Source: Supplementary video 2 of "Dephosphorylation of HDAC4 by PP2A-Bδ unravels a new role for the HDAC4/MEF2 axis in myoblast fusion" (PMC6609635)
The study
The authors use C2C12 mouse myoblasts and zebrafish embryos to ask what the phosphatase PP2A, and particular versions of it defined by their regulatory subunit, does during muscle formation. C2C12 cells grow as single myoblasts and, when switched to low-serum differentiation medium, can become myocytes and fuse into multinucleated myotubes.

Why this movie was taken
It is the knockdown half of a pair; Supplementary video 1 shows control cells. The cell filmed here is a C2C12 myoblast stably expressing shRNAs against the PP2A regulatory subunit B55δ (Bδ). Cells were transfected with Utrophin-GFP (green), which labels F-actin, reseeded in a chamber slide and filmed live by confocal microscopy. The text implies 2 days in differentiation medium. There is a single panel with one labelled cell. Imaging sessions lasted 4 h; the frame interval is not stated, and the frames carry no clock, scale bar or label. The identification rests on the caption and file order.

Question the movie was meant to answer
How do the shape, the cell edge and the F-actin of a Bδ-depleted myoblast behave over time, and where along the edge does any remodelling occur?

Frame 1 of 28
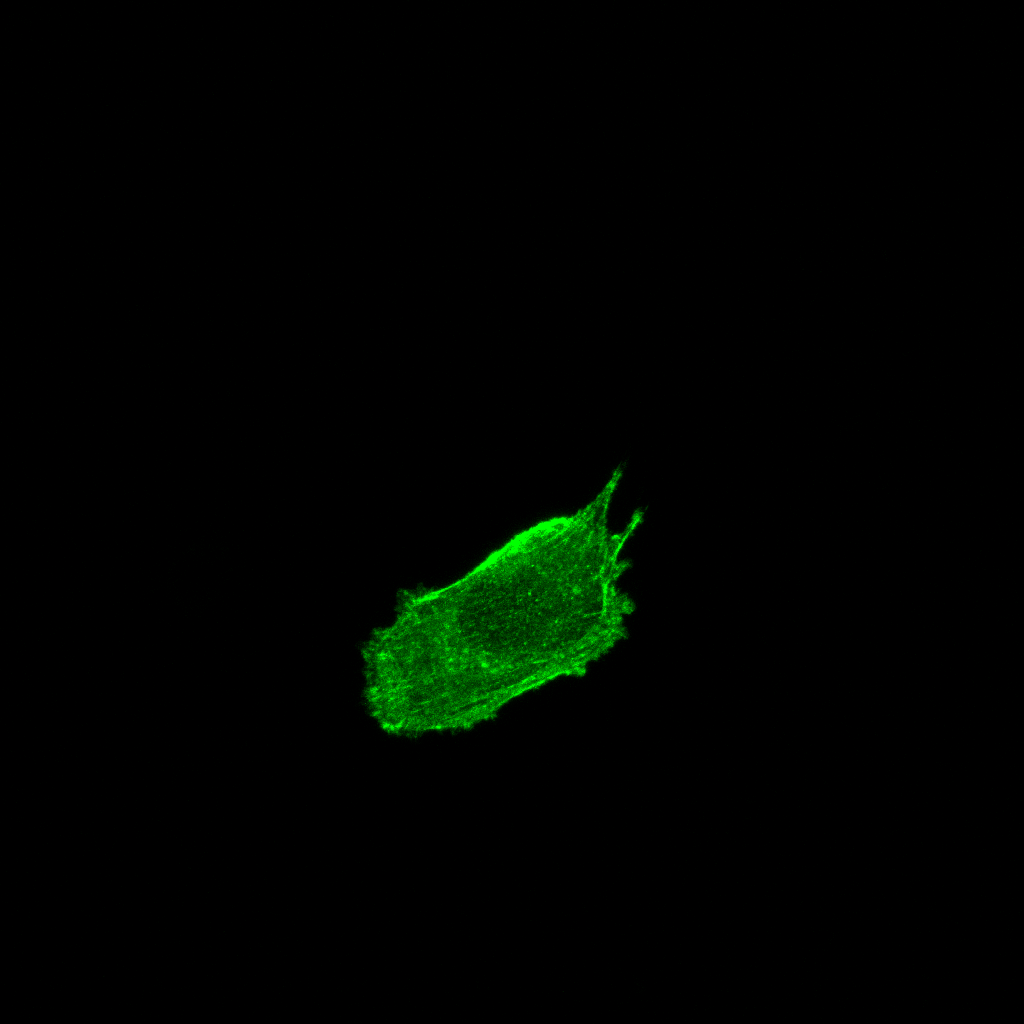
This Bδ-depleted myoblast is spread and roughly oblong, with its F-actin arranged mainly as a cortex, lengthwise bundles and a ruffled margin. Utrophin-GFP binds actin filaments, so its brightness reports where F-actin is dense or the cell thick. In myoblasts generally, Arp2/3-branched networks push out lamellipodia, formin-built bundles support filopodia, and myosin II pulls on stress fibres anchored at adhesions. Differentiating cells must rebalance these to elongate, migrate, align and fuse. PP2A is a phosphatase whose B subunit selects its substrates, so losing Bδ could shift the phosphorylation of actin regulators; the movie asks whether and where the edge then remodels.

At this moment the broad end carries a short, ragged fringe, probably small ruffles or protrusions. The opposite end bears two thin, actin-rich processes, which could be new extensions or retraction fibres left by a withdrawing edge; one frame cannot decide. Along one flank F-actin forms a dense, smooth band, suggesting a contractile cortex or a folded, thickened edge, while fibres run parallel to the other flank. The dimmer central region probably marks the nucleus. No labelled partner is visible, though unlabelled neighbours could be present, and the direction of migration, if any, is still unknown.

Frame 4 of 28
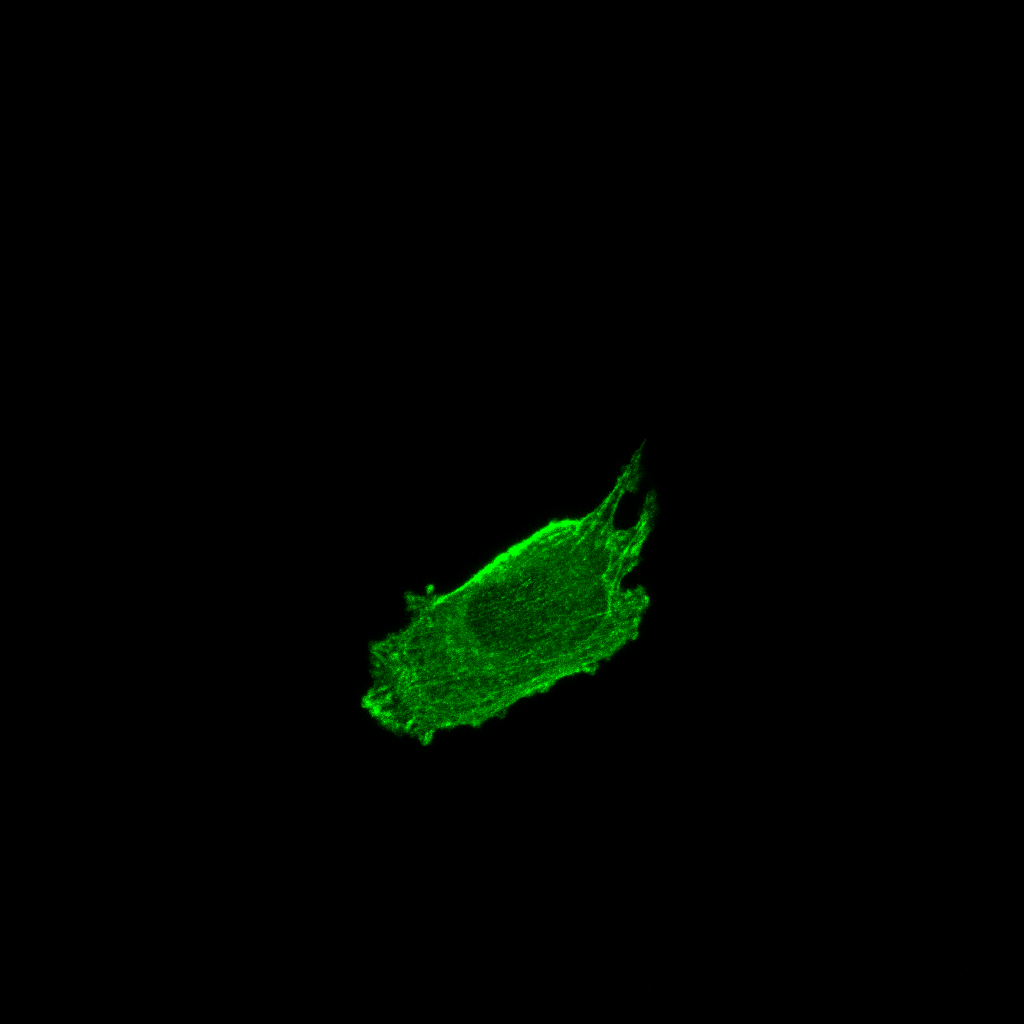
The myoblast is remodelling its edge mainly at its two ends, while the body between them stays almost in place. At the process-bearing end both processes lengthen stepwise. The longer one gains a small, thin fan near its tip with a fine spike beyond it, and lobed, actin-rich folds build up along the shorter one. This growth favours active protrusions over the passive retraction fibres I had left open, probably with branched actin widening the shafts and bundled filaments stiffening their cores. The adjoining margin also pushes out slightly.

The broad end ruffles without clearly advancing or withdrawing: its fringe gathers into denser F-actin clumps and short projections, with a small knob at the nearby shoulder. Protrusion there is probably offset by retrograde flow or weak adhesion. The smooth flank band persists, consistent with a stable, perhaps tensed cortex that suppresses protrusion. With both ends active, the cell has stretched slightly rather than migrated; whether this reflects Bδ loss needs the control.

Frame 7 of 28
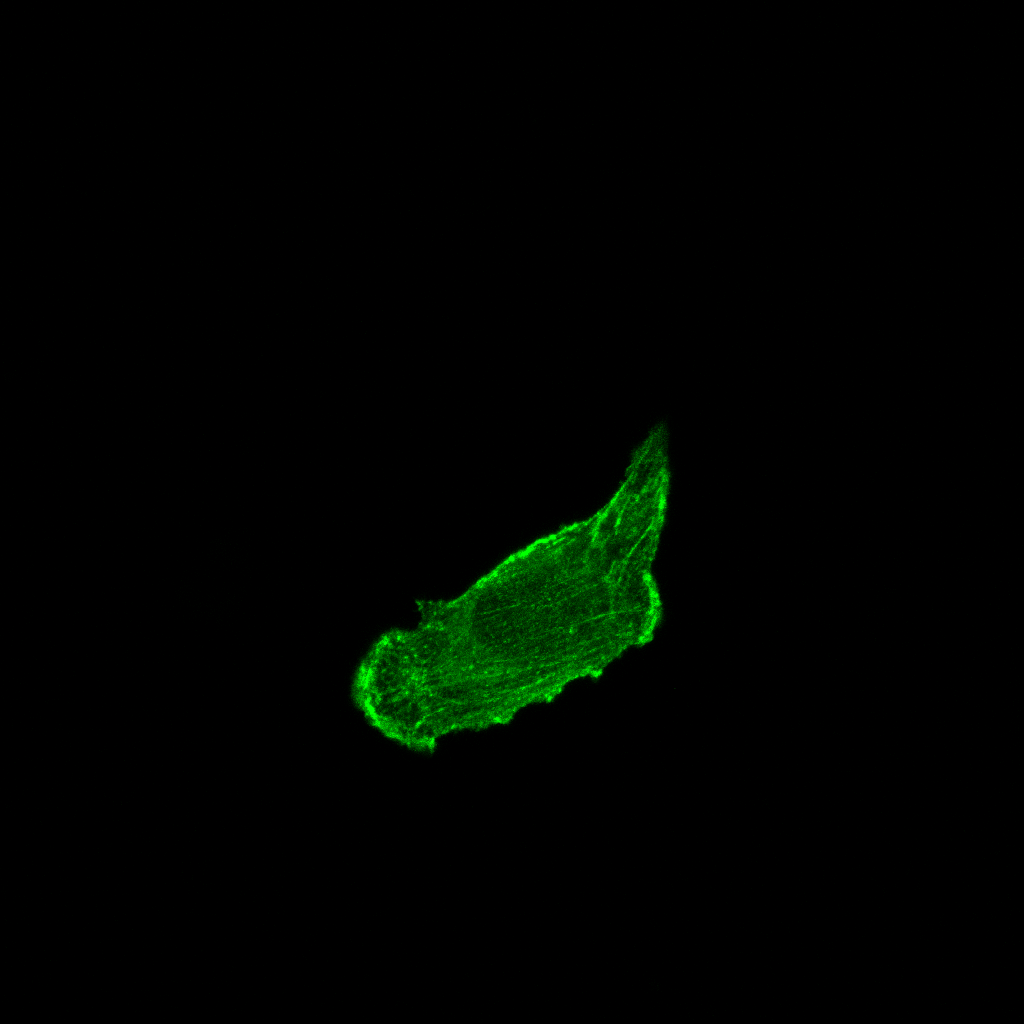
The myoblast is turning scattered protrusions into broad, coherent lamellae at both ends, and its spread area grows by about an eighth. At the process-bearing end, the gap between the two processes narrows and then closes as sheet-like cytoplasm fills it, leaving one tapered extension. Oblique F-actin bundles remain inside, probably the old process cores, now serving as ribs along which branched actin spread the membrane. The tip keeps advancing at close to its earlier pace, but the process widens far more. Beside it, the adjoining margin rounds into a lobe, then a smooth actin-rich rim.

The broad end now advances slightly, its ragged clumps joining into a continuous arc of dense F-actin with a thin, dimmer fringe ahead. This suggests coordinated Arp2/3-driven protrusion, with the arc being either a ruffle or filaments compacted by retrograde flow and myosin. The flank band narrows, yet its peak stays about two and a half times brighter than the interior while the whole cell dims as it spreads. The band is therefore probably a thickened or folded edge being drawn out, rather than a cortex losing its F-actin selectively. Lengthwise fibres look more distinct while the nuclear region barely moves, consistent with bipolar spreading rather than migration.

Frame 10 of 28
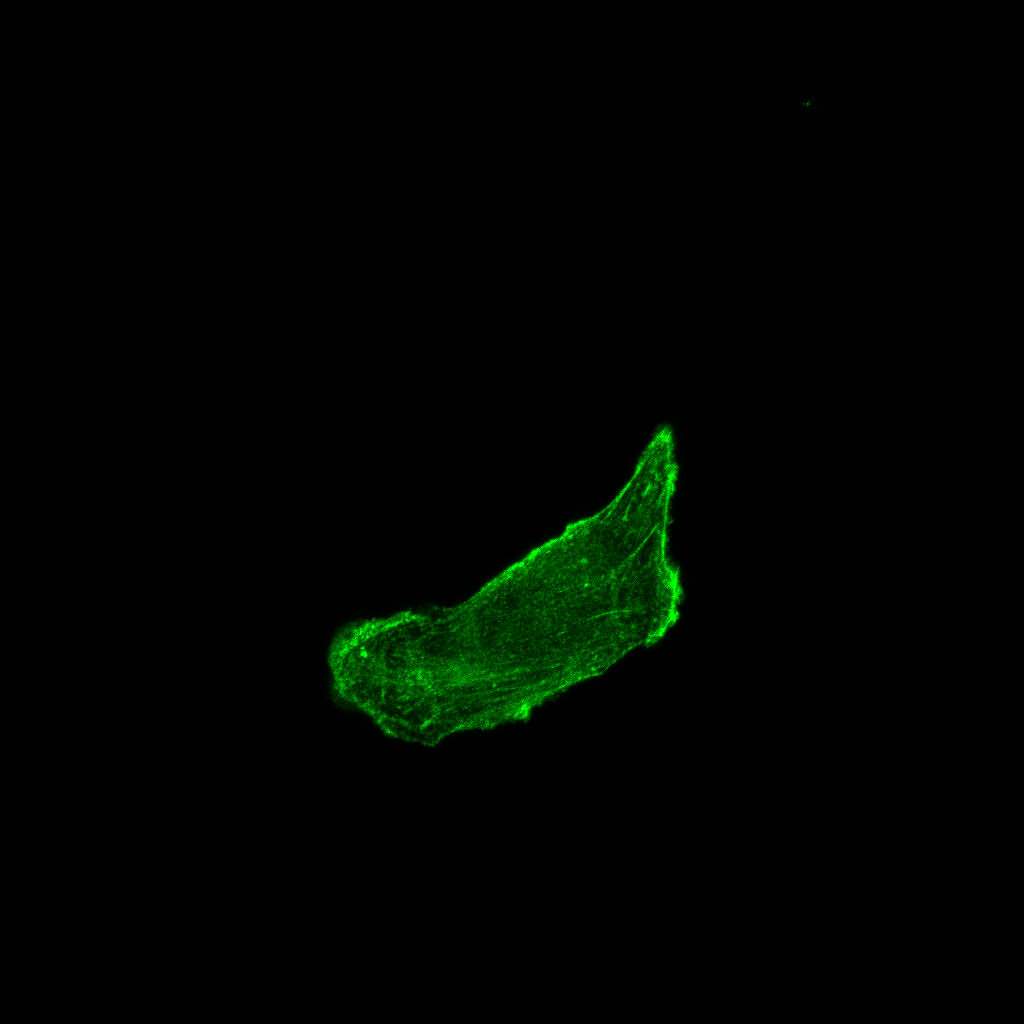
The myoblast keeps spreading from both ends, but the broad end now leads. Its lamella advances and widens toward the shoulder, reaching the small spiky knob there, which flattens into a dim flap. The corner on the other side stays put, probably held by adhesions. The dense F-actin arc does not simply ride forward: it widens and loosens into a broader meshwork as the edge makes its largest gains, then a dense rim re-forms further out and around the shoulder. This suggests cycles of branched-actin protrusion and compaction rather than one lasting ruffle.

At the opposite end the tapered process stalls, its tip gaining F-actin, while the neighbouring lobe pushes out with a thicker, ruffled rim. The margin between them becomes a thin, concave actin cable, the shape expected when a contractile edge is pulled between two adhesion sites. The flank with the dense band meanwhile sinks slightly inward as its band persists, so this side gives ground while the ends advance; tension between the two growing ends could draw it in. The flank with lengthwise fibres loses most of its small bumps, keeping one actin-rich focus. The nuclear region hardly moves, so this is still stretching rather than migration.

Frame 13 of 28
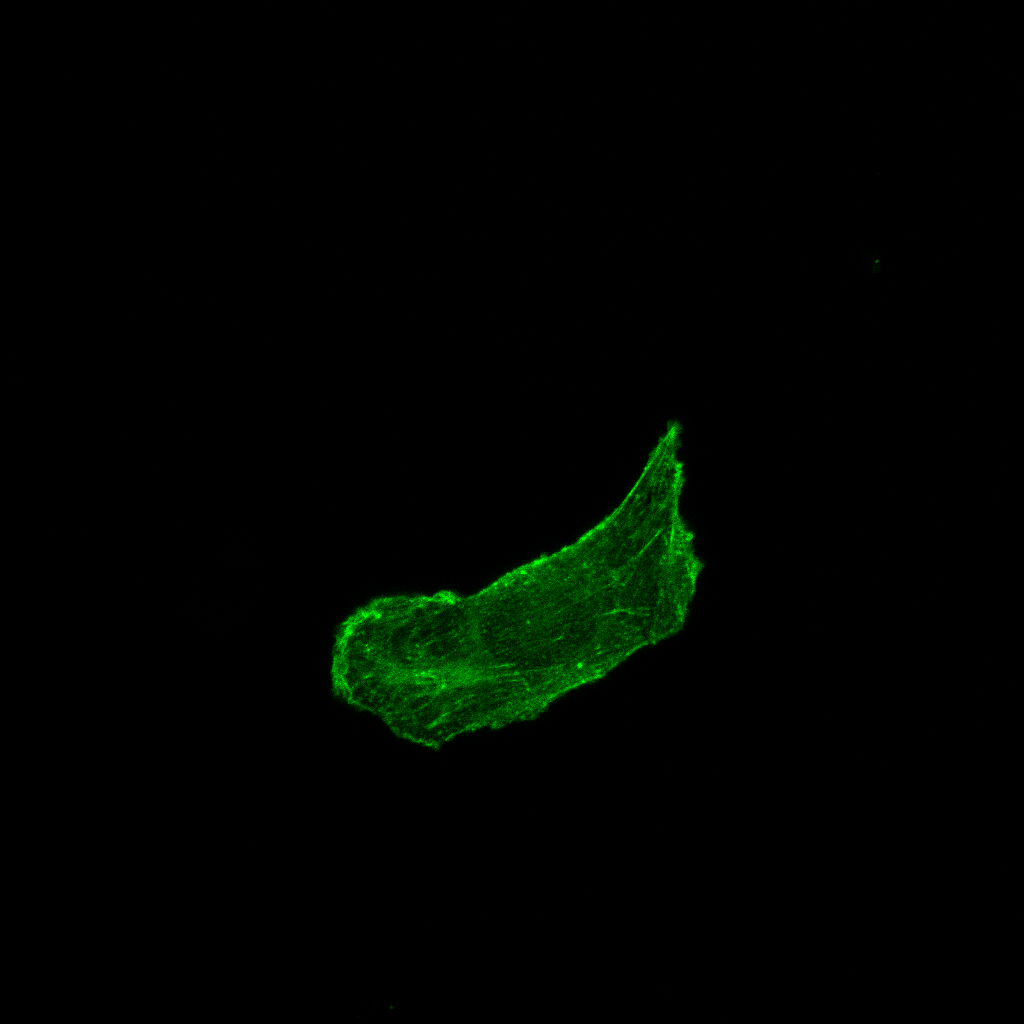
The myoblast now shifts its fastest outward growth to the lobe beside the tapered process, while the broad end stops advancing at its tip and spreads only sideways over the shoulder. The lobe's compact actin rim opens into a thinner, ruffled sheet that pushes out and creeps along the concave margin toward the process. It leaves part of the former edge cable as a fibre inside the cell. That cable was therefore a temporary boundary rather than a lasting brake, probably overtaken by branched-actin protrusion.

At the broad end, dense F-actin moves from the tip to the shoulder and back, leaving a small ruffle at the notch, which suggests that polymerisation shifts along the edge. Behind it, F-actin stays dense in a broad streak along the cell axis. The banded flank retreats further, losing its outward bulge toward the process, so the cell begins to curve. The tapered process sharpens and gains only a little length. On the opposite flank the actin focus slides along the rim and fades, while a separate compact spot appears deeper inside and shifts toward the process end. It could be an actin-coated vesicle; nothing links it clearly to the focus. Fine lengthwise fibres become clearer over the body, although a focus change could contribute.

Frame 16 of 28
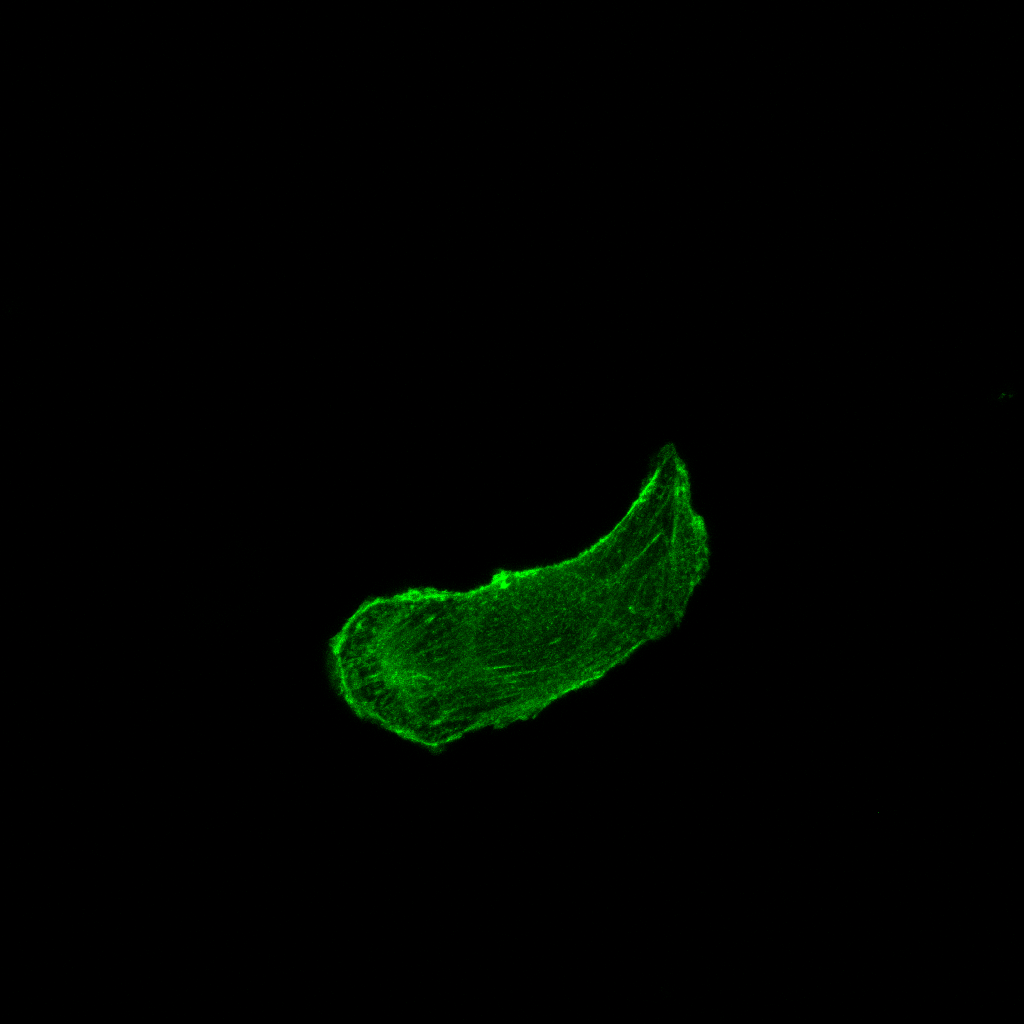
The myoblast now consolidates its broad end, partly withdraws the tapered process and bends into a curve; its spread area stops growing. At the broad end, the notch between tip and fixed corner fills in, and the ragged band sharpens into a continuous F-actin arc with a faint fringe ahead. The axial streak shifts forward into a dense zone behind it, and short radial fibres cross the dimmer gap between. This resembles the transverse arcs and radial (dorsal) fibres of other spread cells, where curved bundles are linked through the radial ones to adhesions at the front (PMC3718327).

The process first narrows to a spike, then shortens abruptly and ends as a blunt tip with a dim veil, perhaps because tip adhesion failed and a lamella re-formed. Meanwhile, the neighbouring lobe spreads slightly, its rim loosening.

The banded flank keeps sinking inward, by nearly a tenth of the cell's width beside the process, and is now clearly concave, while the opposite flank holds still. This fits an edge under tension between two anchored ends, though tension is not measured here. On it an actin focus grows in place into a small bump. The compact spot inside the opposite flank is gone, so it was short-lived. The ends behave independently, without migration of the cell body.

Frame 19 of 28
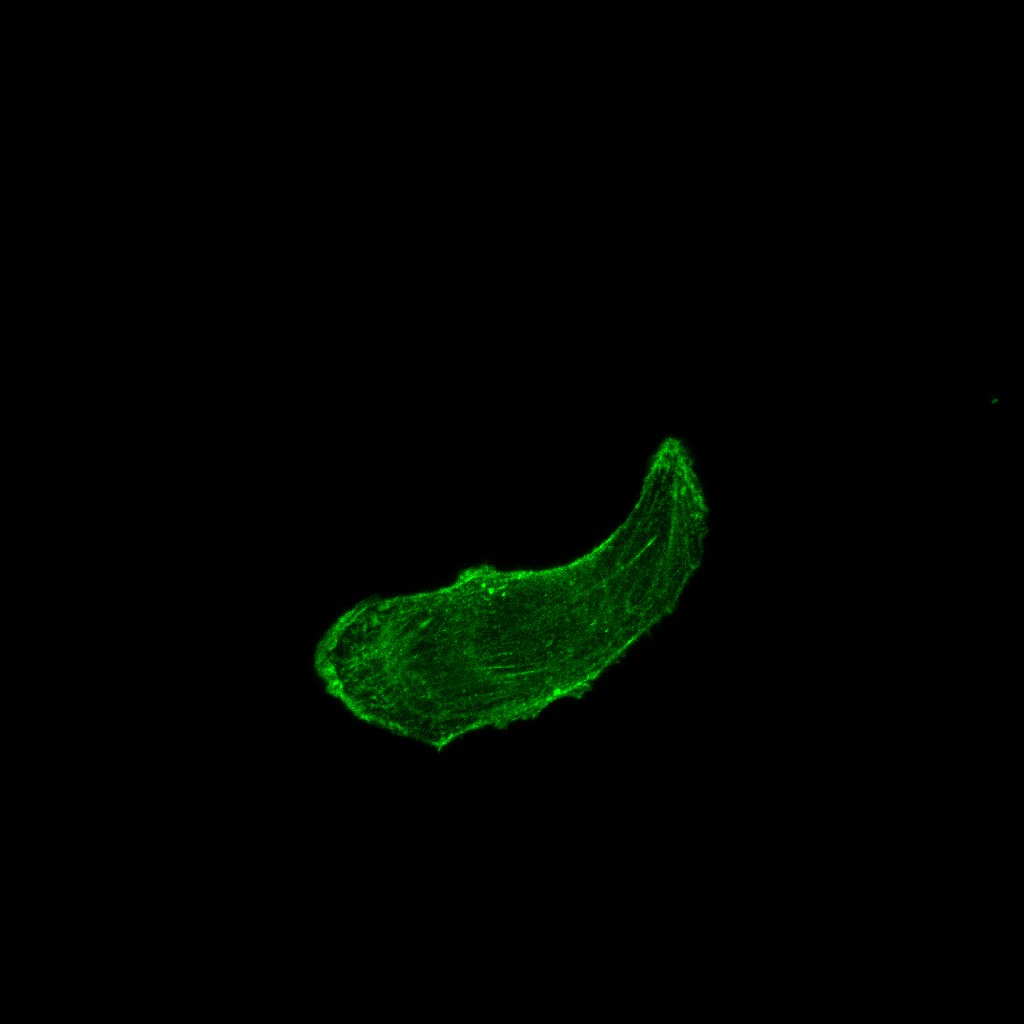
The myoblast resumes its advance at the broad end while reinforcing the blunted process. The dense arc I described as consolidated first breaks into a ragged meshwork as the edge moves out, then a compact rim re-forms further out as it briefly stalls, leaving the end more tapered. This repeats the earlier protrusion-and-compaction cycle, so the arc was a temporary state. The denser actin zone where the radial fibres met thins on the side of the fixed corner but persists toward the shoulder, so this network is being redistributed rather than simply lost, perhaps as the edge's direction of advance shifts. The fixed corner holds and sharpens, as expected at a firm adhesion under pull.

The process barely lengthens but thickens with F-actin after a brief side ruffle, and fibres converge on its tip, probably re-anchoring it. The neighbouring lobe draws in on the side away from the process and pushes out beside it, leaving a smoother convex margin.

On the concave flank, the inward bowing stops. The bright focus spreads into a low ruffle that pushes outward, and a few compact actin spots appear just inside and persist. They could be actin-coated vesicles from ruffle closure, or small adhesive or podosome-like clusters. The opposite flank regains small bumps and one bright spot.

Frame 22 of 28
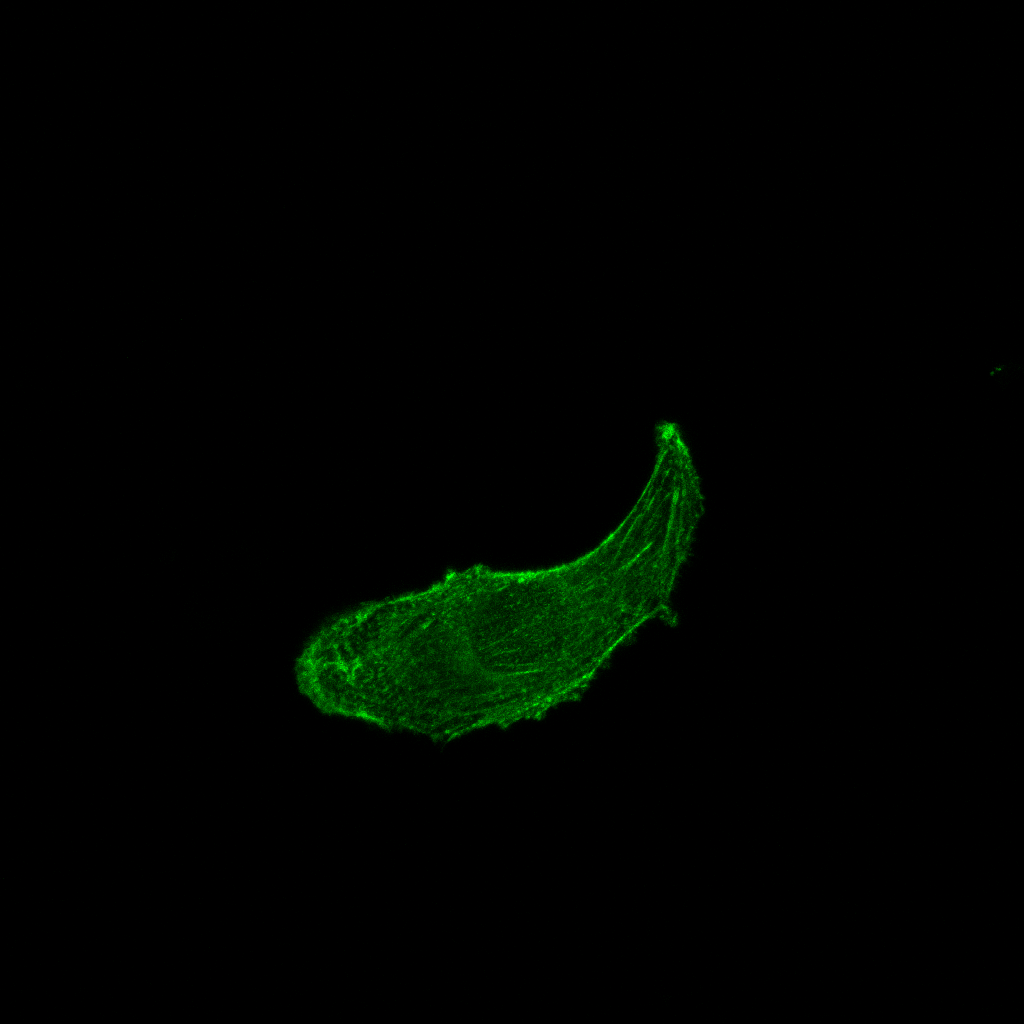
The myoblast elongates as its broad end advances again and its tapered process tightens into a narrower, slightly longer tip. At the broad end, the compact rim loosens as the edge makes its largest step outward, so the two changes cannot be put in order at this frame rate. Curled F-actin ridges then appear just behind the edge. These resemble dorsal ruffles or the rims of macropinocytic cups, so some branched actin is probably folding the upper membrane rather than pushing the edge.

The long-held corner blunts and draws in slightly, leaving a faint fibre outside it, probably a retraction fibre from a weakening adhesion. In the process, F-actin bundles become more distinct and converge on a dense tip, consistent with tension on a renewed anchor. The neighbouring lobe pulls in further on the side away from the process, leaving a small hooked knob, perhaps a ruffle still held to the substrate.

The concave flank's low ruffle breaks into small bumps without giving back the ground it gained, and the spots inside it largely fade, so they were transient rather than stable adhesive clusters. A brief spot pair near the opposite flank also disperses.

